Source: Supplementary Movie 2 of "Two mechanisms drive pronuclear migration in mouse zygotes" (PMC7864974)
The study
The authors inject mouse eggs with mRNAs for fluorescent markers, fertilize them in vitro and film the live zygotes. They track the male and female pronuclei, which enclose the paternal and maternal chromosomes, and test what moves them.

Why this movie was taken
Male and female pronuclei normally form at different distances from the cell surface. A low dose of nocodazole, a microtubule-depolymerizing drug, was used to partly take down the meiotic spindle remnant and so change where the female pronucleus forms. Top: zygote in DMSO (control). Bottom: zygote in 1 µM nocodazole. Magenta is H2B-mCherry (DNA; projection through the cell); white is MyrGFP (cell surface; a single equatorial section). The second polar body, which forms around excess maternal DNA, may also be seen. Male and female are not labelled in the frames. The clock gives hours from pronuclear formation (0 h) and runs to 2 h over 9 frames, about 15 min apart. Scale bar 10 µm.

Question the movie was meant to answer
Does the place where a pronucleus forms affect how it then moves, and how do the pronuclei in the two zygotes compare?

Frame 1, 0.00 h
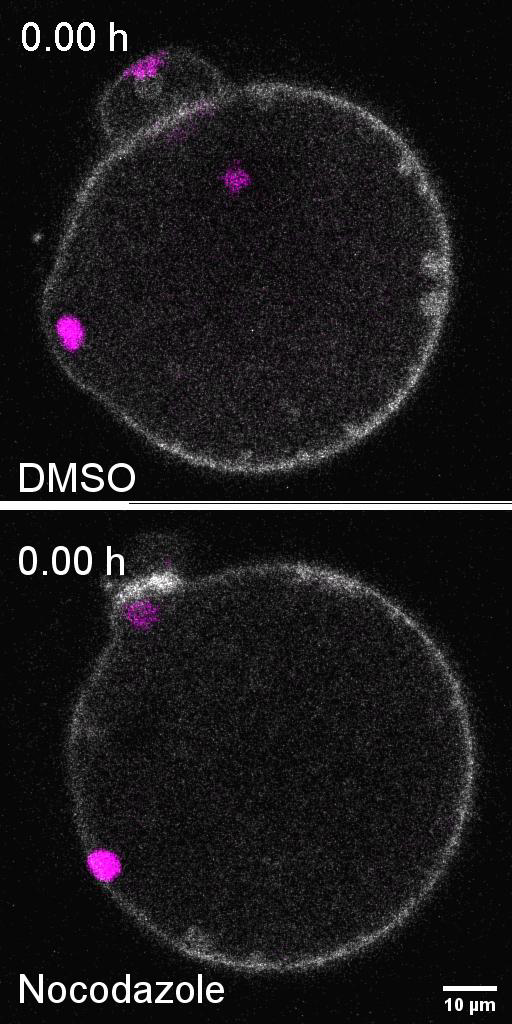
Each zygote has just enclosed its two parental chromosome sets in separate pronuclei, which must come together near the cell centre before the first division. In mouse zygotes, the male pronucleus normally forms under the cortex where the sperm entered, then moves inward in a fast actin-dependent step followed by slower microtubule- and dynein-dependent transport. The female forms near the second polar body, usually deeper, probably because the meiotic spindle remnant holds its chromosomes away from the cortex. Partial loss of that remnant tests whether starting position shapes later movement.

In both zygotes, the compact, H2B-bright chromatin at the surface is probably male: paternal DNA exchanges protamines for histones and so could load much labelled H2B, and in DMSO it sits in a slight bulge resembling a fertilization cone. The dimmer chromatin nearer the polar body is probably female. In DMSO it already lies roughly 14 µm inside the surface, whereas in nocodazole it sits within about 5 µm, beneath MyrGFP-rich membrane next to a faint polar body. The drug has thus apparently given the female a male-like cortical start. Because DNA is projected but membrane is one section, these depths are approximate. All four chromatin masses are still small, and no movement can be judged yet.

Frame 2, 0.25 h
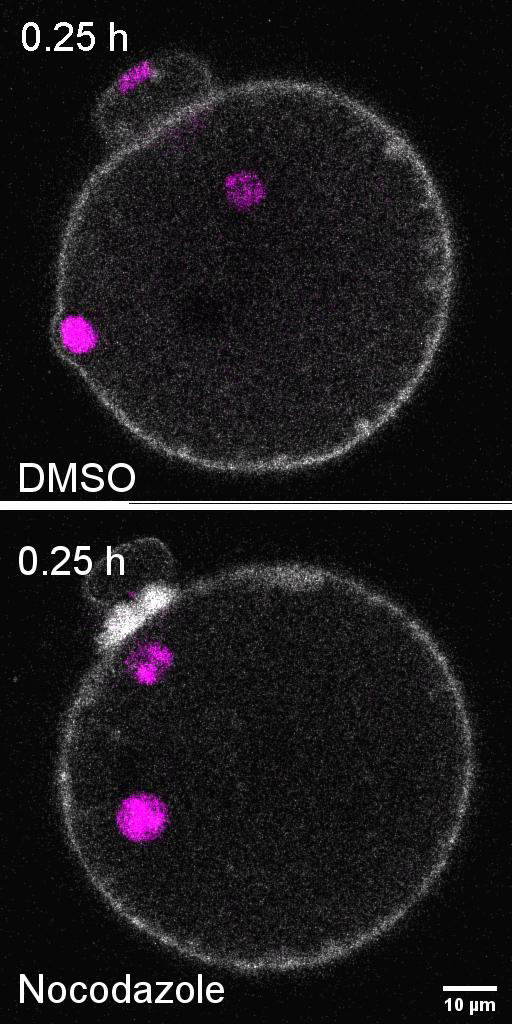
In the nocodazole zygote, both pronuclei have left the cortex and moved inward within 15 minutes: the probable male by roughly 11 µm toward the cell centre and the probable female by about 8 µm. The drug-shifted female thus now makes a large early inward step like the male's. Part of her shift reflects the outward bulge over her flattening into the round cell outline, much as a fertilization cone does, but she also lies deeper beneath the MyrGFP-rich membrane, about 8 µm instead of 5. Known male migration begins with cone flattening and actin-driven transport, so a cortical start probably gives the female access to the same machinery. A companion movie of the same study fits this: at this dose, and with Spire2 overexpressed, dense F-actin lines the cortex beside a cortical female, while the cortex near a deeper DMSO female carries much less at first. No actin is labelled here.

In DMSO, the deep female shifts only 2–3 µm, and the male remains in a now narrower cone, so its fast step has not begun. All four pronuclei are swelling as chromatin decondenses, and the nocodazole female's H2B is clumpy.

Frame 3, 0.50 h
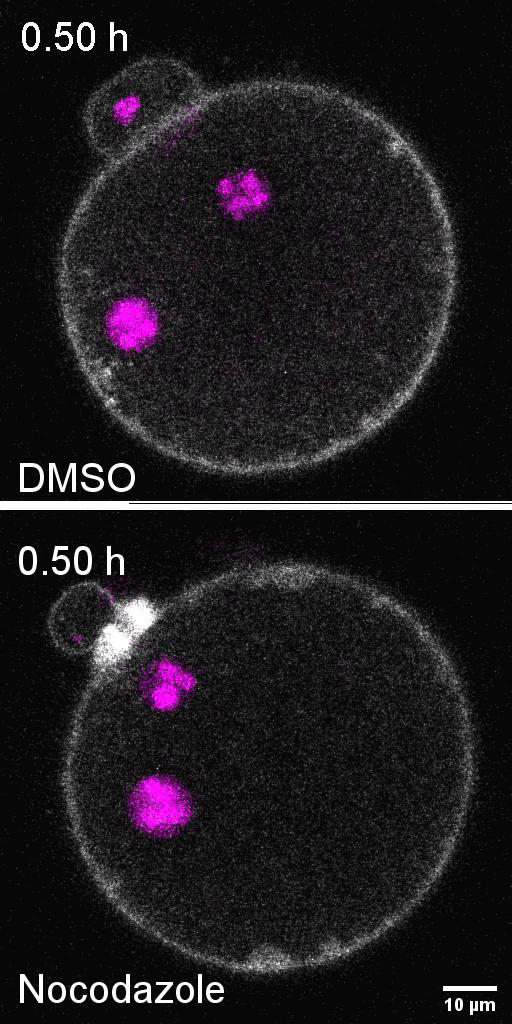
The DMSO male pronucleus now makes its fast inward step: it moves about 10 µm in 15 minutes as its cone flattens into the round cell outline, leaving patchy MyrGFP-rich membrane nearby. The nocodazole male moved as far one interval earlier, so this dose has not visibly weakened that step, consistent with an actin-driven push. The nocodazole male now slows to about 4 µm, suggesting a shift to the slower transport phase, although microtubules are not labelled.

The nocodazole female moves another 4–5 µm inward, away from the membrane patch, while the deep DMSO female shifts less than 1 µm. That contrast strengthens the idea that a cortical start gives her a male-like early movement, although the drug itself could contribute. Her H2B now forms distinct clumps, as does the DMSO female's, so clumping is not a drug effect. All four pronuclei keep enlarging. The gap between partners narrows in both zygotes, from about 41 to 32 µm in DMSO and 29 to 23 µm in nocodazole.

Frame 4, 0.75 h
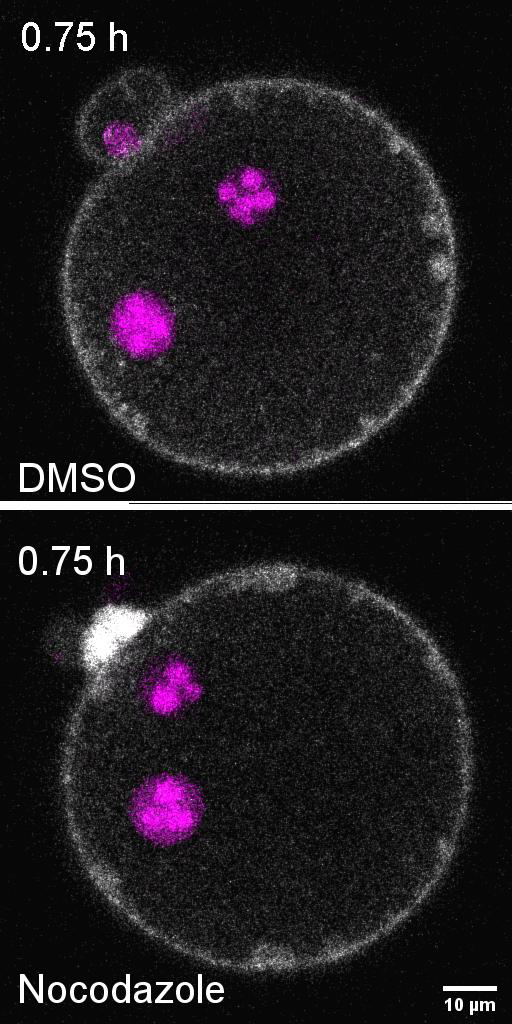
The fast inward phase has ended in both zygotes, and their pronuclei now creep. The DMSO male slows from about 10 µm to under 2 µm in 15 minutes, repeating one interval later the slowdown of the nocodazole male, which now also moves only 1–2 µm. The nocodazole female, after her large early steps, slows to about 1 µm, close to the near-stationary DMSO female. Cortical starters thus share a brief burst that fades once they are inside, as expected if a surface-linked push hands over to slower, probably microtubule-based transport. The gaps barely change, near 31 µm in DMSO and 23 µm in nocodazole.

The pronuclei keep swelling, with the males now roughly 12 and 13–14 µm wide. The nocodazole male's H2B separates into clumps within dimmer nucleoplasm, while the DMSO male's stays more even, probably reflecting a slightly later stage. The DMSO polar body's chromatin also spreads and dims, suggesting it too is decondensing.

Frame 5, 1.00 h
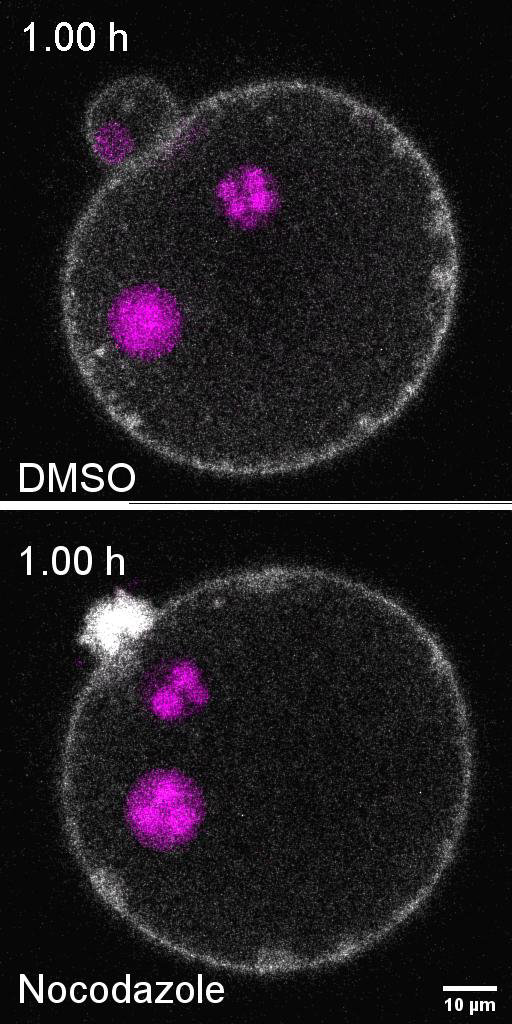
The four pronuclei now mainly grow rather than travel. The DMSO male, DMSO female and nocodazole male each shift by less than 1 µm, near the measurement limit, and the drug-shifted female moves only about 1 µm inward. The gaps are almost unchanged, about 30 µm in DMSO and 22–23 µm in nocodazole. With the early burst over, a cortical start no longer sets a pronucleus clearly apart. Three pronuclei still lie 20 µm or more from the cell centre and the DMSO female about 15 µm, so any slower, probably microtubule-based transport has most of its work left.

The males swell fastest, from roughly 12 to 13–14 µm wide in DMSO and from 13–14 to 15 µm in nocodazole, probably as nuclear import expands them and paternal chromatin unpacks. Their H2B becomes more even, while both females stay smaller and clumpy. The DMSO male's roughly 1.4-fold volume gain during near-standstill suggests that growth does not depend on travel.

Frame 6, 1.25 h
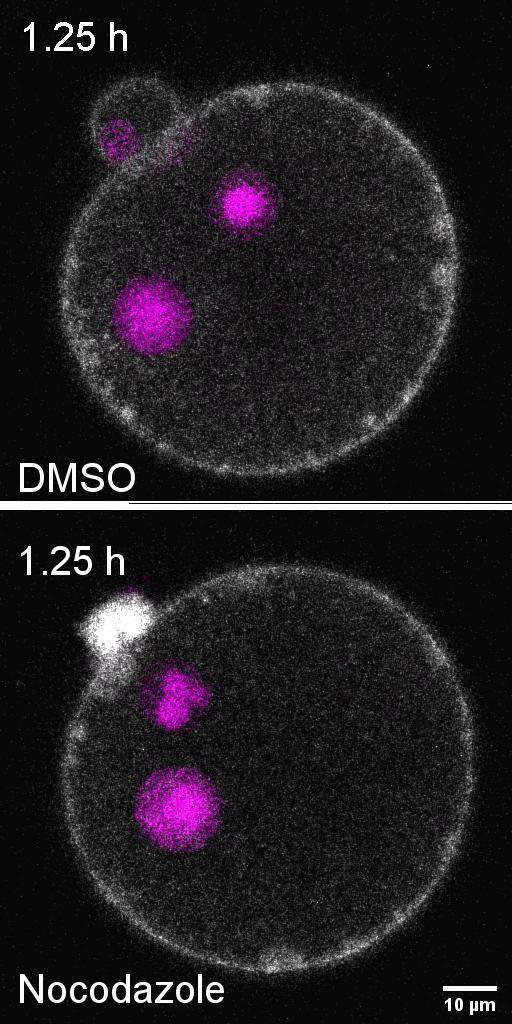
The pronuclei now take a small step together in both zygotes, after an interval dominated by growth. The DMSO male advances about 1.5 µm and the nocodazole male about 2 µm toward the cell centre. Each female shifts about 1–1.5 µm toward her partner; the DMSO female gains about 1 µm inward, the drug-shifted female hardly any. The gaps shrink from roughly 30 to 27 µm in DMSO and 22–23 to 21 µm in nocodazole. All four move at similar speeds wherever they formed, so a cortical start appears to shape the early burst rather than this phase. Slow microtubule- and dynein-dependent transport could produce such a step; if so, enough microtubules remain at this nocodazole dose. Microtubules are unlabelled, and one interval of small steps cannot show whether transport is sustained.

The males keep swelling, to about 15 and 16 µm. The DMSO female's H2B clumps now appear as one central core within a dimmer rim. Control zygotes in companion movies make the same change, so her chromatin has probably gathered, rather than clumps merely overlapping in projection; in other mouse zygotes small nucleolar precursors fuse into one large body (PMC6101414), which might draw chromatin together. The drug-shifted female stays clumpy.

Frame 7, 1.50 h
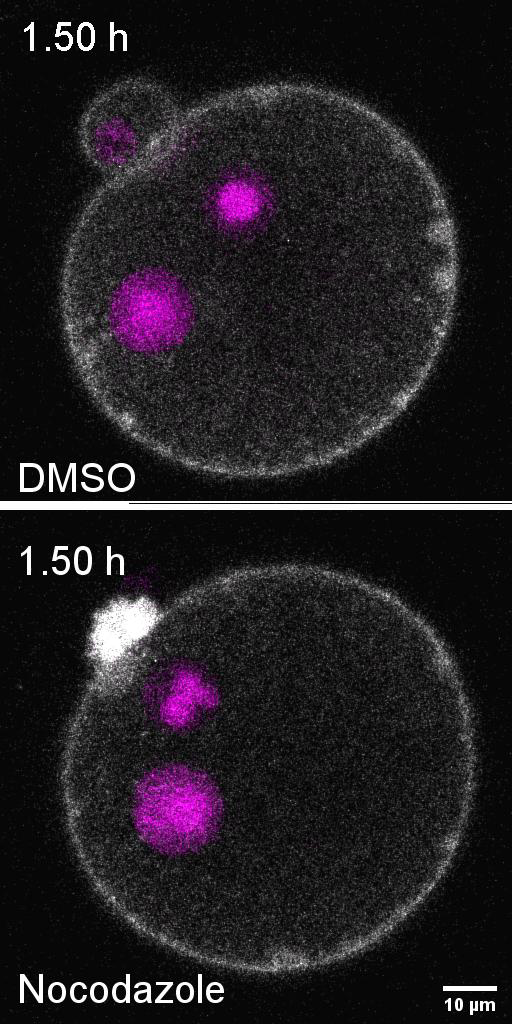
The small steps of the previous interval slacken: no pronucleus moves more than about 1–1.5 µm, and not all of that is inward. The drug-shifted female gains about 1 µm toward the cell centre, while the nocodazole male stays put, leaving their gap near 21 µm. In DMSO, each pronucleus shifts just under 1 µm: the male about 0.5 µm inward, the female slightly outward, with the gap narrowing from roughly 27 to 26 µm. Each female also shifts the same way as her polar body in DMSO, or the MyrGFP-rich mass above her in nocodazole, so slight turning of the zygote could explain part of her movement. Any slow transport is therefore weak or intermittent here, and low speed in both zygotes gives no sign of a drug-specific block.

Growth has not slackened with travel: each male gains about another 1 µm in width, to near 16 µm in DMSO and 16–17 µm in nocodazole. The DMSO female keeps her central H2B core, and the drug-shifted female's chromatin remains lobed and off-centre, away from the overlying surface, so both patterns persist rather than flicker.

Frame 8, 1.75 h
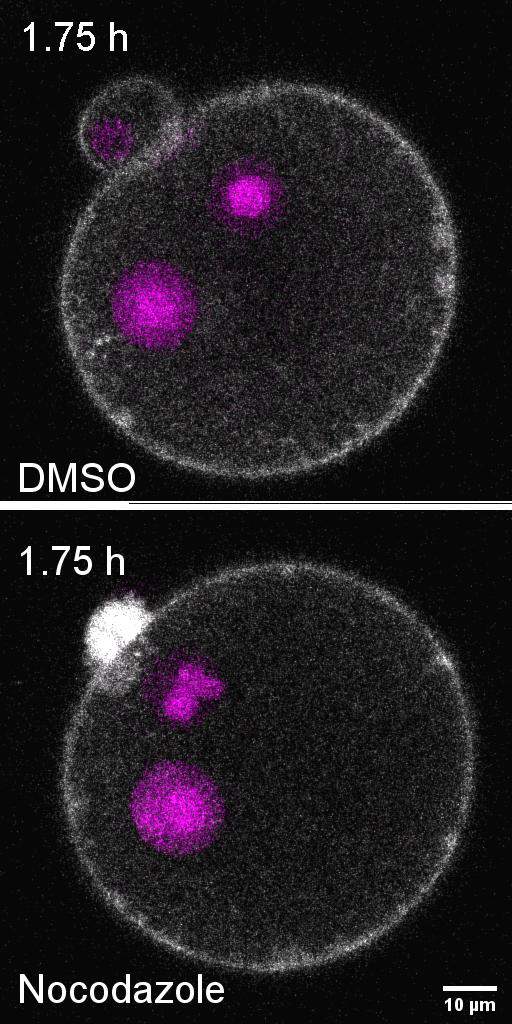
Neither pair closes its gap, although the DMSO male still creeps about 1 µm inward. The nocodazole male moves under 0.5 µm. Both females shift about 1.5 µm, mostly sideways: the DMSO female ends about 1 µm farther from the cell centre, the drug-shifted female at nearly the same depth. The gaps therefore widen slightly, to about 27 µm in DMSO and 22–23 µm in nocodazole. In DMSO, both partners shift in the same rotational sense while the polar body stays put, so the cytoplasm may be turning or drifting; the male's inward gain comes on top of that. He has now edged inward in each interval since his burst, which fits weak but continuing transport, whereas the nocodazole male has moved inward only once in the last four intervals. With one zygote each and steps near the measurement limit, this cannot be pinned on the drug. Nothing now distinguishes the cortically started female by her speed.

All four pronuclei keep growing by about half a micrometre in width. The females, now roughly 14–15 µm wide, remain smaller than the males, at roughly 16 and 17 µm. Continued nuclear import probably drives this expansion. The drug-shifted female's H2B lobes separate more clearly within dim nucleoplasm, while the DMSO female keeps her central core.

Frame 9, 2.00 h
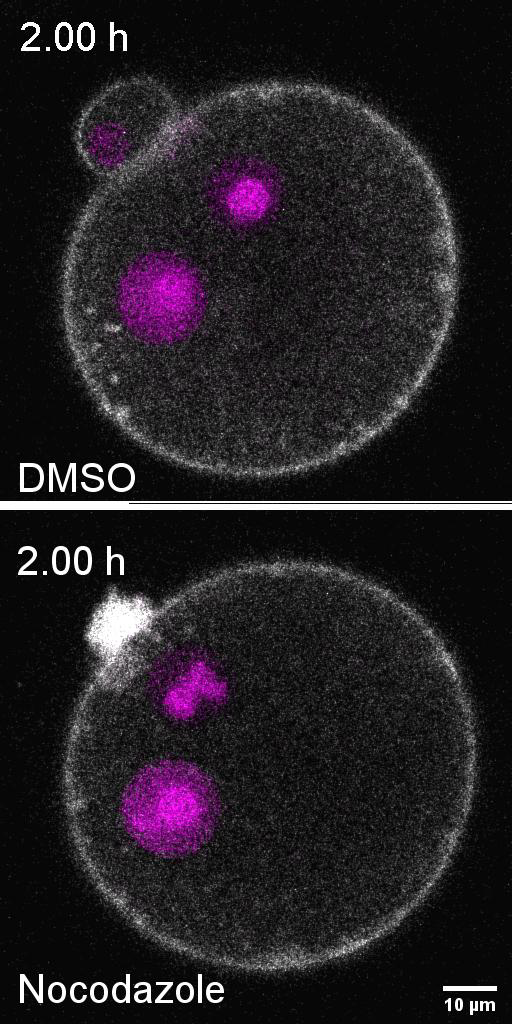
By 2 h both pairs are still apart and off-centre, so the early burst has moved them off the cortex and slower transport has yet to bring them together. In DMSO the male moves about 2 µm, 1–1.5 µm of it toward the centre, narrowing the gap from about 27 to 25 µm. In nocodazole both partners shift about 1 µm without approaching the centre, the male ending about 1 µm farther out, and their gap stays near 23 µm. Since 0.75 h the DMSO male has gained about 5 µm inward and the drug-shifted female 2–3 µm, while the nocodazole male and DMSO female have made no net inward progress. The slow phase thus differs between pronuclei, but not simply by formation site; one zygote each cannot show whether the drug slows the male.

Over the whole movie, the drug-shifted female's centre goes from roughly 5 to 16 µm deep, mostly in the first 30 minutes, while the DMSO female goes from 14–15 to about 19 µm. This supports formation site, not parental origin, as what allows the early step, though a direct drug effect remains possible.

The males, now about 16 and 18 µm wide, keep a brighter H2B patch within dimmer nucleoplasm, now off-centre in DMSO, perhaps chromatin gathering around nucleolar precursors, or overlap in projection.

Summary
A mouse zygote must bring two separately formed pronuclei from its periphery toward its centre. Other work describes a brief actin-driven push off the cortex, then slower microtubule- and dynein-dependent transport; neither filament is labelled here.

At 0 h both males, identified by bright H2B and distance from the polar body, lie at the cortex. The DMSO female lies about 14 µm deep, the nocodazole female about 5 µm. Between 0 and 0.25 h both nocodazole pronuclei jump inward as the surface over the female rounds up. The DMSO male jumps about 10 µm between 0.25 and 0.50 h as its cone flattens. By 0.75 h all four creep. From then to 2 h the DMSO male edges about 5 µm inward and the nocodazole female 2–3 µm; the nocodazole male and DMSO female make no net inward progress. Meanwhile the pronuclei swell, the males to about 16 µm (DMSO) and 18 µm (nocodazole). Partners end apart and off-centre, with gaps of about 25 µm (DMSO) and 23 µm (nocodazole).

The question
Partly answered: formation site appears to govern early movement. Between 0 and 0.50 h the cortically formed nocodazole female moves inward about 12–13 µm, like the males, while the deep DMSO female moves about 3 µm. From 0.75 to 2 h all four take small steps of at most about 2.5 µm per interval, and net progress no longer sorts by starting position: one cortical starter gains 5 µm, another nothing. The males travel comparably overall, roughly 17 µm (DMSO) and 16 µm (nocodazole) toward the centre, so the drug did not obviously block their burst; whether it weakened the nocodazole male's slow phase is open. Maternal origin therefore does not prevent a male-like step. A companion movie supports an actin basis: at this dose, with Spire2 overexpressed, dense cortical F-actin lies beside a cortical female. However, there is one zygote per condition, the drug could act directly, bulge flattening contributes, and 2 h is too short to judge centring.

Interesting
An intensely MyrGFP-bright mass grows over the nocodazole female, mostly by 0.50 h, and lasts to 2 h. It is separate from the round, thin-walled body beside it, probably the polar body, which is clear at 0.25–0.50 h and then leaves the section. Similar masses appear beside polar bodies in companion zygotes without nocodazole, so it is not drug-specific and does not show a poor division. It may be membrane piling up near the polar body's attachment, or a first polar body remnant; confidence in either is low. Membrane z-stacks from before polar body extrusion would tell.

DMSO polar body chromatin spreads into a nucleus-like disc by 1.00 h but then stays near 8–9 µm while the pronuclei grow. Its small cytoplasm may limit it: in mouse embryos, nuclei formed in less cytoplasm are smaller (PMC4913252). The size difference is clear, the cause a guess. Measuring an import reporter or changing polar body volume would test it.

Female H2B organizes differently: the DMSO female's clumps become a central core by 1.25 h, while the nocodazole female stays lobed. Chromatin may gather around fusing nucleolar precursors, delayed by cortical formation or drug. Confidence is low: companion DMSO females reach a core anywhere from about 1 to 2 h, so normal variation could explain it. Three-dimensional imaging with a nucleolar marker, plus drug washout, would help.

